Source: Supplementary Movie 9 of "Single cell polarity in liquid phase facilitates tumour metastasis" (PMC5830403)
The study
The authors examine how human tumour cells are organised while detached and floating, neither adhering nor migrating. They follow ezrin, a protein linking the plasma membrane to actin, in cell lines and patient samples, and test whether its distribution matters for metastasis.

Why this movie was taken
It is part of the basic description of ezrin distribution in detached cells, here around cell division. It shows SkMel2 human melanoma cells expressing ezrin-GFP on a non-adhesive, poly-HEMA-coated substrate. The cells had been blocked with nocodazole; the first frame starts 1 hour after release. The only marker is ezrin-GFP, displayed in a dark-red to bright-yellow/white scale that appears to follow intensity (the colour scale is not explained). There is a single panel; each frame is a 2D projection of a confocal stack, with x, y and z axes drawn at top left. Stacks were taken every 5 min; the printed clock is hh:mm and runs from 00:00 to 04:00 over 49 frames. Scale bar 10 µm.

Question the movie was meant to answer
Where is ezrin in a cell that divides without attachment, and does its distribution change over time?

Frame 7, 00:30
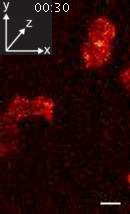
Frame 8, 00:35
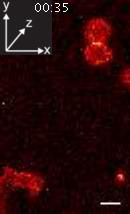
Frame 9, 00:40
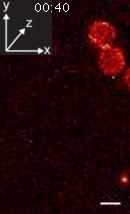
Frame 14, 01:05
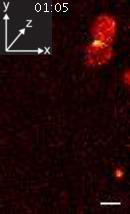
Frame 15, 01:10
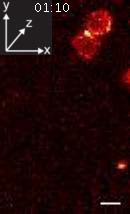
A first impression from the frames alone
One daughter behaves as a fixed pivot while its sister swings and is later carried away, so the 'floating' pair may be weakly anchored. Seen: from about 00:30 to 04:00 the upper daughter stays within a few micrometres of one spot. Its sister swings around it through roughly 100° or more, mostly hanging below and to the left, then leaves down and left after 02:55. The passing body at 00:30-00:35 also moved mainly downward. The right-edge cell stays put for 4 h, which argues against the image being re-centred on the pair. Inference: there is a mild current, and the upper daughter is held by a tether, a coating defect or a dip while the other trails downstream. This would weaken the assumption that both daughters are unattached and offers a drag-assisted reason for their parting. It would also let identities be carried through 02:15: the pivot is the weakly polarised daughter, and the capped one swung beneath it. The held daughter was usually the less polarised while paired, so weak attachment could be a hidden variable.

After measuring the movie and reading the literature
One "floating" daughter cell is held in place
After one melanoma cell divides on a supposedly non-stick surface, one daughter stays within about 5 micrometres (usually 2) of the spot its mother occupied for nearly four hours while its sister swings around it and later moves away, so this "floating" pair was probably weakly held at one point.

The test that would settle the cause could not be run: the movie is a projection without height, reflection or membrane signal. What follows is one division in one movie.

The first reader's observation holds. In 45 of 45 frames from 00:20 to 04:00 the upper daughter lies within 5.1 µm of one point, on average 1.8 µm away, and its mean squared displacement is flat from 5 to 80 minutes. Its sister swings through 137°. The stillest point of the pair is the upper cell's centre, not the midpoint. The image was not re-centred, because the cell at the right edge is fixed to 0.6 µm. The mother had already reached this site in the two frames before cleavage (1.3 and 2.4 µm away), so one daughter kept her place.

Is it held? In Movie 4, on the same coating, none of 10 cells was as confined, although one came close. Simulated cells at 10-30% of bulk mobility never matched the pivot, but at 1% most did. A weak point contact, tether or cell-sized pit is the best reading; very high drag remains possible. A broad dip fits poorly because it should hold the midpoint. Firm adhesion is unlikely: the cell stays round and its ezrin patch turns by about 46° between frames after separation. Roundness alone proves little, since one cell on plastic in Movie 16 also stayed round for half an hour.

A current is plausible: the trailing direction, the sister's departure and one passing body roughly agree. A slight tilt would look the same, and two other objects did not drift. Current-driven parting is not supported, as the estimated drag, 0.02-0.03 pN, is in my judgement too small to break an intact bridge.

Whether the hold affects polarity cannot be told. The lower cell was more polarised in 20 of 22 paired frames. With the side facing its sister removed this falls to 18, 17 or 13 of 22, so it is not purely furrow signal. After separation it is 4 of 9.

The paper does not discuss the motion, though Fig. 2g shows it unmarked; Supplementary Fig. 1 does not address it. Nearest is PMC4891134: tumour cells drift over a non-stick surface unless deliberately tethered. What remains is one unintended case during division, a caution about the word "floating" rather than a new principle.

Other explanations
1. Movie re-centred on the pair: about 3%. Against: edge cell fixed to 0.6 µm and uncorrelated.
2. No hold, only chance or exceptionally high drag: about 13%. For: about 1% of bulk mobility reproduces the SD; Movie 4 cell h is nearly as confined. Against: flat MSD, 0 of 10 cells as confined.
3. Broad shallow dip: about 7%. For: the fitted trap is very soft (2e-9 N/m if all variance is thermal). Against: it should hold the midpoint, but t = 0.06.
4. Held by unlabelled debris or cell: about 7%; not testable with GFP only.
5. Strong integrin-type adhesion: unlikely, not excluded.
6. POLARITY: the lower cell had the larger bright-pixel share in 20 of 22 paired frames. Removing the side facing the sister weakens but does not at once abolish this: 18, 17 and 13 of 22 as the excluded zone grows (p = 0.0004, 0.002, 0.18). After separation 4 of 9 (0.206 v 0.202). So the paired difference is partly real in this pair, not only furrow signal; frames are not independent, and n = 1 pair cannot link it to attachment.
7. Identity swap at 02:15: less likely because the pivot site is continuous, but it rests on one 5-min step.

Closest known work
Nearest opened: PMC4891134 (passages). Detached tumour cells drift over a cytophobic surface unless lipid-tethered; a tethered cell stays put while debris moves quickly past. Same motion signature; there the tether is deliberate and no division is shown in the passages read. Left as new here: one unintended case in which a daughter keeps the mother's place while its sister pivots and leaves.
PMC5735089 (passages): Dictyostelium on Lipidure show Brownian movement and fail abscission, similarly on poly-HEMA; an earlier silane surface left cells sometimes adhering. Same concern, other organism.
PMC12191188 (passages): nocodazole-released MSCs finish cytokinesis on Pluronic; no motion analysis in the passages read.
Search abstracts only: PMC5823655 and PMC5058720 (adhesion or tension in abscission), PMC5762343 (imaging drift), PMC5491521 (confined Brownian motion reveals bacterial tethers).

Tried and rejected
Re-centring: rejected with the edge cell. Common jitter: cannot be fully excluded as a contributor (debris rho 0.72 raw, 0.46 in differences) but does not create the pivot, since the edge cell does not follow. K-means artefact: rejected, same SD after separation. First Movie 4 tracking was noisy and was replaced by matched filtering of 10 seeded cells, some with close neighbours. My first view that the paired polarity difference is only furrow signal was tested and did not hold fully. An odd/even-pixel check of patch angle disagreed by only 1°, but neighbouring compressed pixels are not independent, so this understates the error. Searches for residual attachment or confinement on low-adhesion surfaces found no direct report.

